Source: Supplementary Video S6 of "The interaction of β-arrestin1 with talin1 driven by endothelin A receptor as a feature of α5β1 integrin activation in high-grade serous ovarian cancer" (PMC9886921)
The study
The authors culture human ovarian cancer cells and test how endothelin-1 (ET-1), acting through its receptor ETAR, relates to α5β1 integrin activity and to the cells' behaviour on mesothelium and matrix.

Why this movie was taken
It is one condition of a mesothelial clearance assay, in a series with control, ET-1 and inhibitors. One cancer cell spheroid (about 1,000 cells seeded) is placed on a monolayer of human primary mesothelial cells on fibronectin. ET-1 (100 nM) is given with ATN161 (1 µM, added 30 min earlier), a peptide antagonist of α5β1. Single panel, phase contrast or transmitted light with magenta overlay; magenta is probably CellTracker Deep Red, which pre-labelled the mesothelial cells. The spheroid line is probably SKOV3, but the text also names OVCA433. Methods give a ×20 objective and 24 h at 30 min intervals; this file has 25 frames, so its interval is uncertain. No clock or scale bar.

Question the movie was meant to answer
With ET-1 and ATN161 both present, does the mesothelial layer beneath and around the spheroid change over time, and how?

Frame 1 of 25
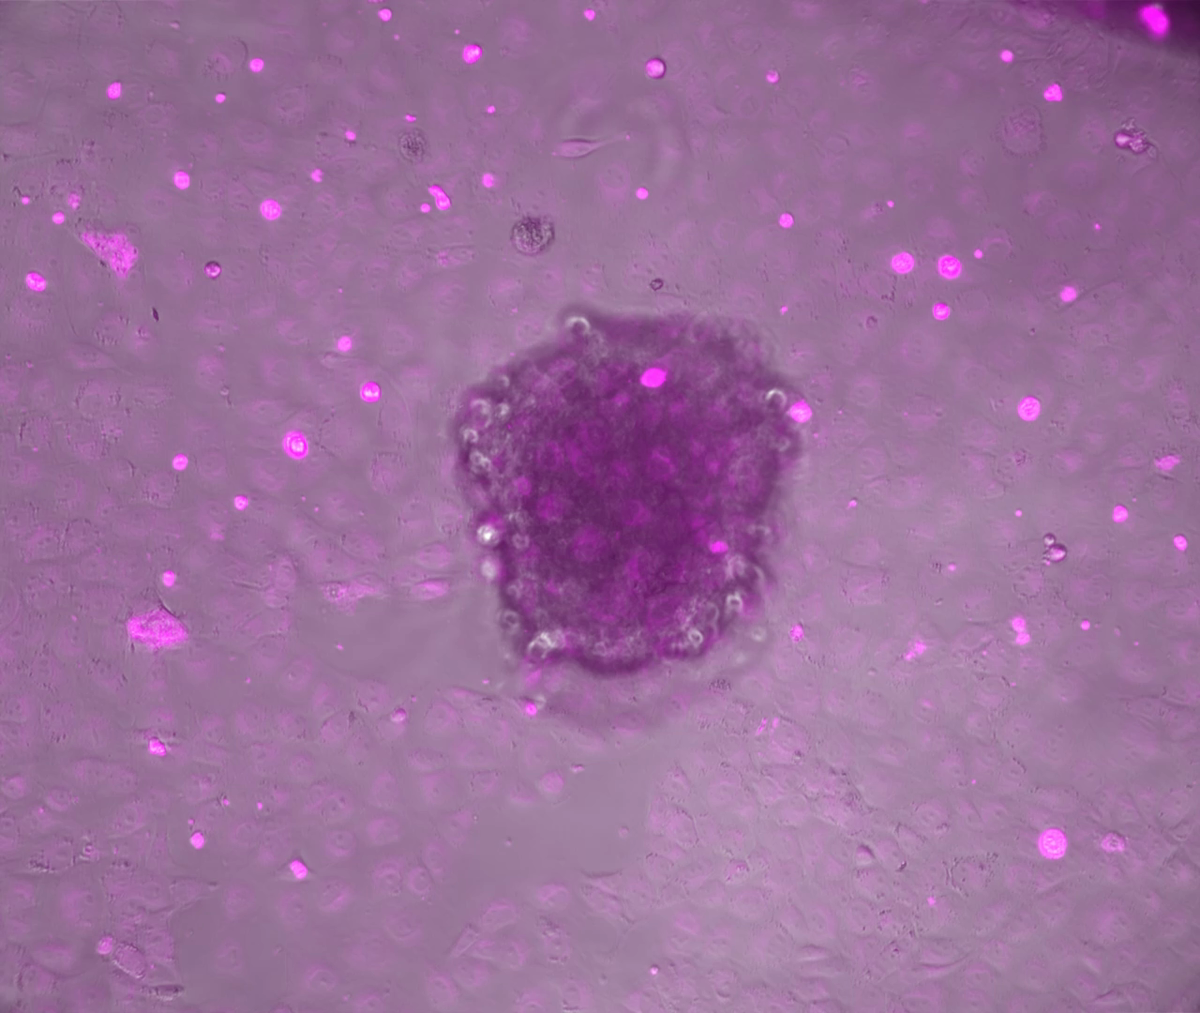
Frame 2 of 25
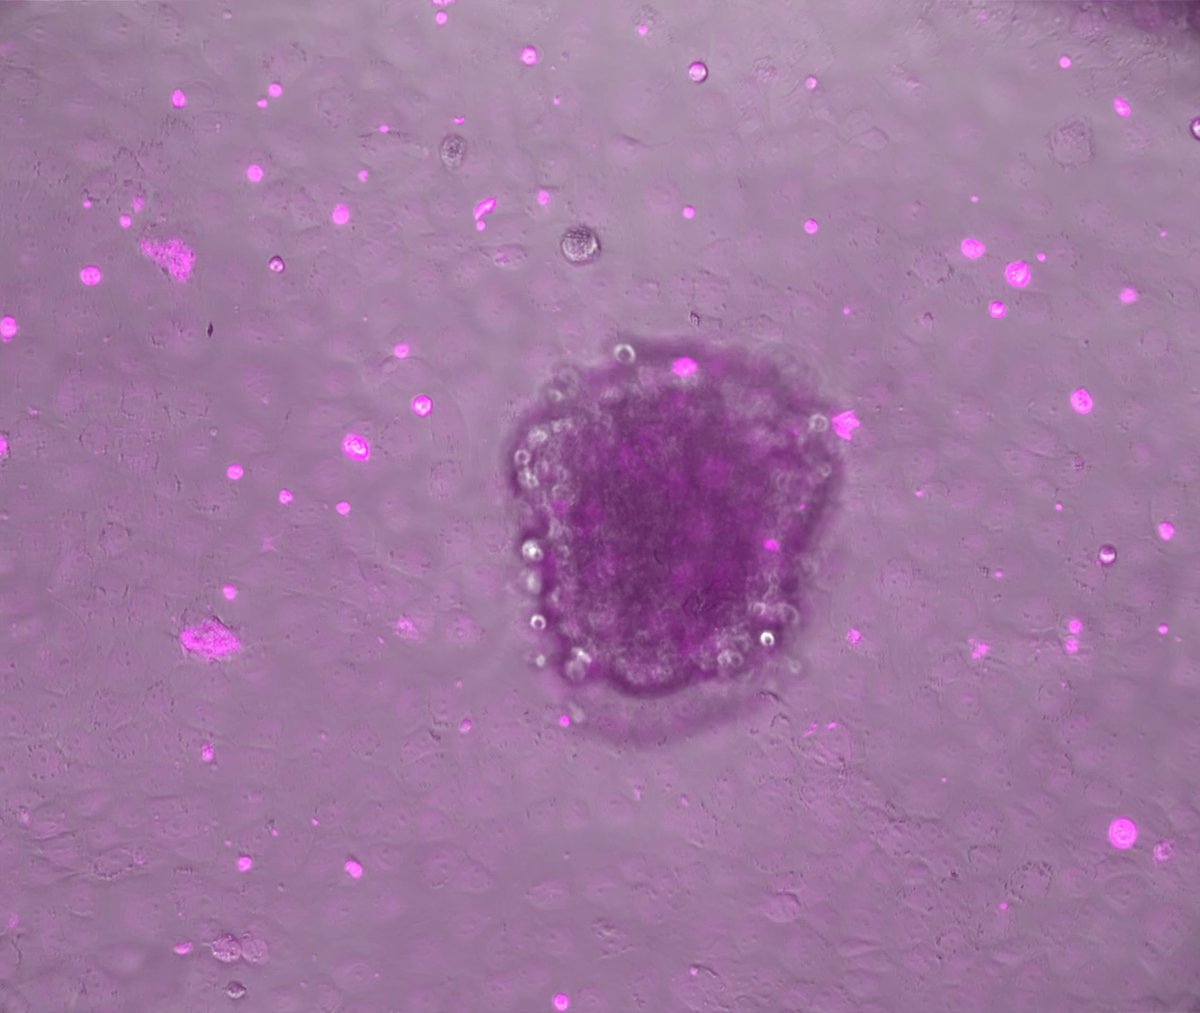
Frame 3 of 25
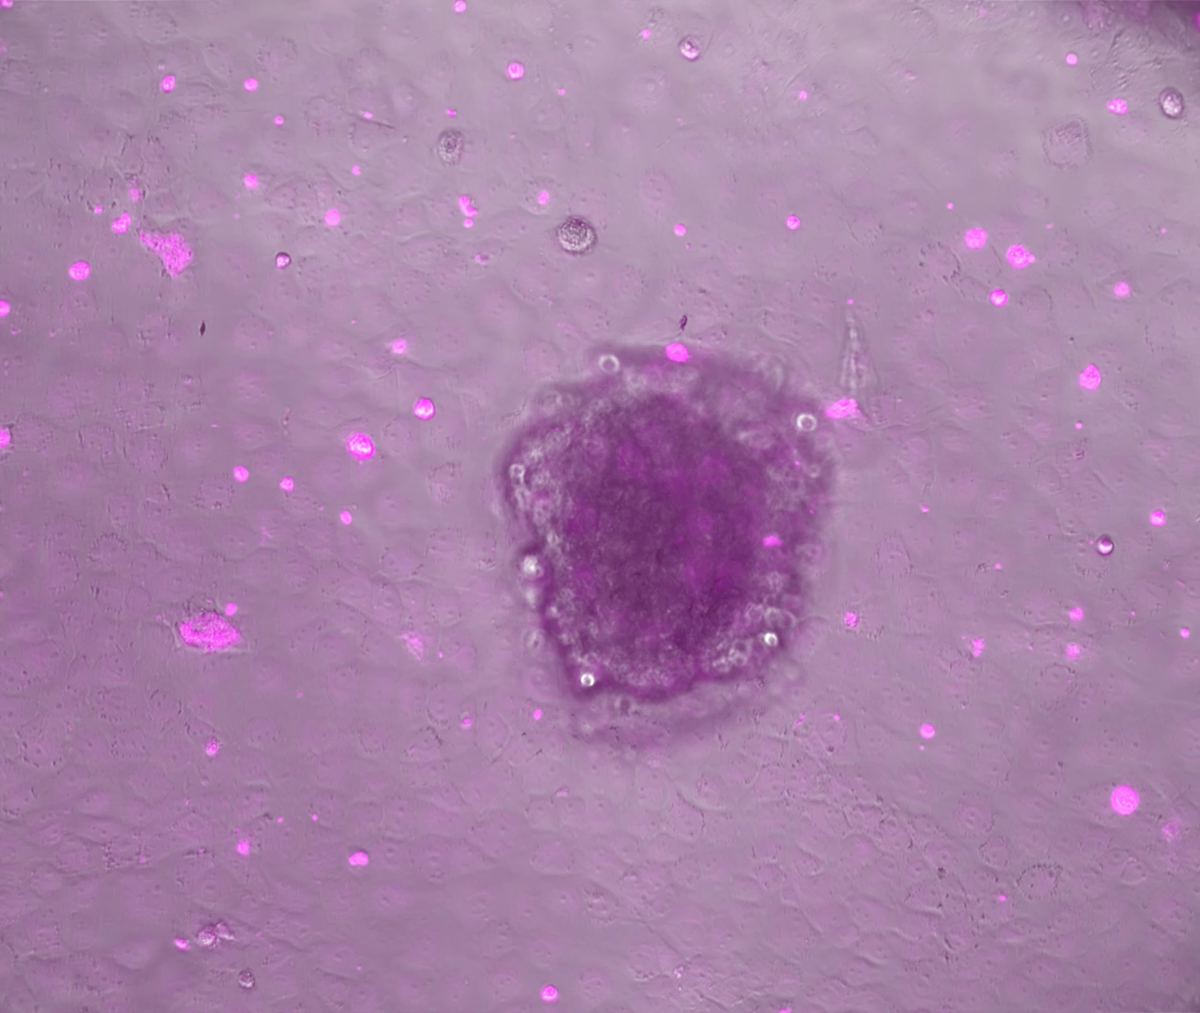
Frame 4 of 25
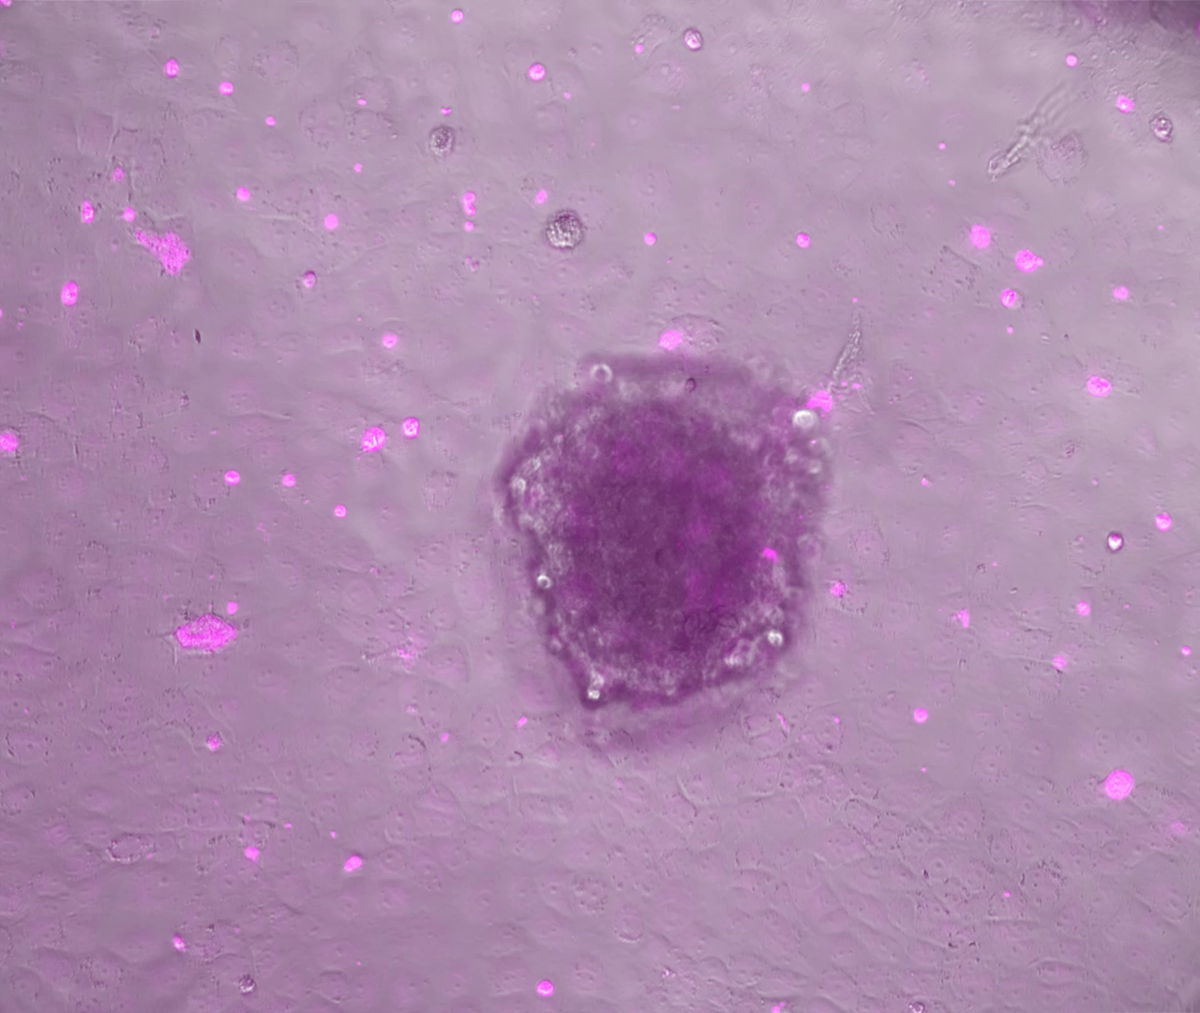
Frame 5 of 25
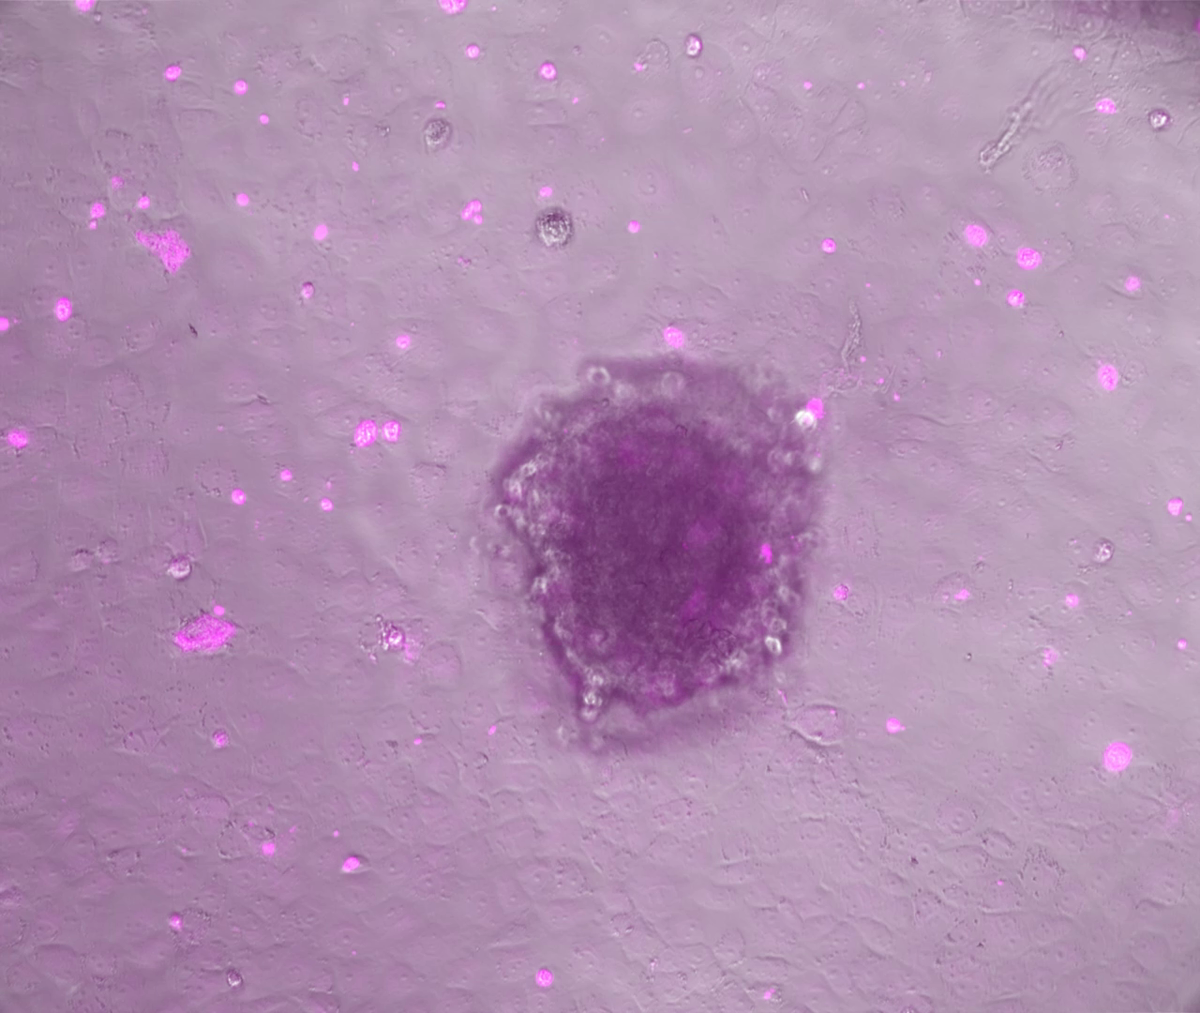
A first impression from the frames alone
The opening starts while neighbouring bare gaps close, so mesothelial cells may first be drawn out from under the spheroid. Seen: the outside gaps fill with labelled cells within frames 1-3. In those frames the first label-free patch appears beneath the spheroid, left of centre and toward the flank that faced a gap. Established: an epithelial sheet can spread into a bare gap and put tension on connected cells behind it. Inference: closure outside could pull apart or thin the layer under the spheroid, and cancer cells could then hold and enlarge a hole they did not start. If so, pre-existing gaps would confound clearance comparisons between conditions. Continued growth after the gaps closed argues that this could explain initiation only.

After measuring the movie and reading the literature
Bare gap may help open nearby mesothelial layer
In one movie the first hole under a tumour cell cluster appeared while lining cells on that side moved toward a healing bare gap, but the cluster slid the same way at least as fast, so the gap cannot be named as the cause.

The test that would separate gap healing from spheroid drift came out against the gap reading, and replicates are lacking, so what follows is an association in one spheroid.

The mesothelial sheet is not intact when filming starts. Frame 1 shows two bare gaps, one touching the spheroid's lower-left edge; both are nearly shut in frame 2 and gone in frame 3. In that time a cell-free patch appears beneath the spheroid, left of centre. It grows from 0.7% of the core in frame 1 to 7.2%, 15% and 18% in frames 2-4 and 71% in frame 25. The first reader's observation holds.

Do cells leave from under the spheroid toward the gap? Yes. After correcting the stage jump, 7 of 8 trackable cells under the spheroid within 250 px of the gap centre moved more than 10 px toward it, against 4 of 16 farther away; block matching agrees. In gap-free S4 and S5 the largest outward sector drift is 0.8-6.6 px in six frame pairs, against 23.8 px here. By frames 3-4 none of 10 near cells moved so, yet the hole kept growing. The first reader's refuting result, no motion toward the gap, was thus not found, and a role limited to initiation remains possible.

Four measurements oppose it. The spheroid itself moved (-9,+18) px in the same interval, and only 3 of 8 near cells outran it toward the gap, so drag by the spheroid, or a sheet carrying it, explains their motion as well. Yet 13 of 16 far cells lagged the spheroid, so it did not drag the layer evenly. The hole is not at peak divergence. Only 24 of 56 label peaks under the spheroid could be tracked. S8 opens by its third distinct image without an adjoining closing gap, so a gap is not necessary. S1 and S2 start with small holes under the spheroid.

The paper scores only the 24 h area. Its Fig. 6C appears to use this field: both gaps are visible at 0 h, unremarked, and the plotted ATN161+ET-1 value, about 0.68 by eye, is not visibly below the lower ET-1 values. Supplementary Figs. 5 and 7 add no gap information. The nearest paper opened, PMC8337086, shows that mesothelial flow affects clearance; PMC4309897 shows gap closure tensing surrounding tissue.

I put gap-assisted initiation at 33-35%, drag and coincidence about 30% each. Firmer is that layer integrity at the start differs among these six movies and should be scored. A test needs gaps at set distances, gap-only and gap-free layers.

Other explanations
1. Spheroid drift dragged the attached lower-left layer (about 30%). For: spheroid shift (-9,+18) px in the same interval; near cells do not outrun it (5 of 8 slower). Against: most far cells under the same spheroid did not follow (13 of 16 lag it in the gap direction), and rim cells outside it converge on the gap. The reverse, a sheet carrying the spheroid, fits these data too. 
2. Ordinary spheroid-driven clearance that merely coincided with healing (about 30%). For: S8 opens early without an adjoining closing gap; S1 and S2 holes enlarge without one; growth here continues after closure. Against: the one-sided motion in the first interval, absent in S4 and S5. Drugs and batches differ, so this comparison is weak. 
3. Fading, focus or compression makes a false hole (about 5%). For: magenta falls 44.7 to 30.8 over frames 1-6; the hole is texture loss. Against: sharp edge, visible cells around it, authors' outline at 24 h.

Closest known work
Nearest: PMC8337086 (opened selected passages). Flows in a confluent mesothelial layer, set by topological defects, change local density and clearance; it cites hole formation by such flows. Same: layer motion not made by the tumour alters clearance. Different: aligned LP-9 cells and defects, not a bare gap closing beside a spheroid. What is left as new: one instance of a hole starting on the gap side during gap closure, cause unproved. 
PMC4309897 (opened selected passages): gap-edge cells exert tension on surrounding tissue during closure. Same: the mechanical premise. Different: no spheroid; no tear behind the edge in the passages read. 
PMC13290391, PMC6110746, PMC13469578 (search openings only): stress behind migrating edges, follower pulling, spontaneous holes; not clearance assays. 
PMC12110144 (opening only): clearance by endometriosis spheroids.

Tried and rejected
Green-channel block matching of the sheet: too few reliable matches. First hole segmentation: mask jumped to a dark corner from frame 5; redone with a seeded mask. Divergence peak as predictor of hole site: failed, (720,600) rather than near (590,540). Hand tracks of the central cell b and of c, g, h, i, k, l: ambiguous or implausible, not used. Sheet motion relative to the spheroid: went against the gap reading. First cross-movie flow run returned nothing, repeated at half resolution. My earlier note that S4 had no clear hole was narrowed after looking at frames 15-25. S1, S2 and S8 frames are not times: each image is held about five frames.

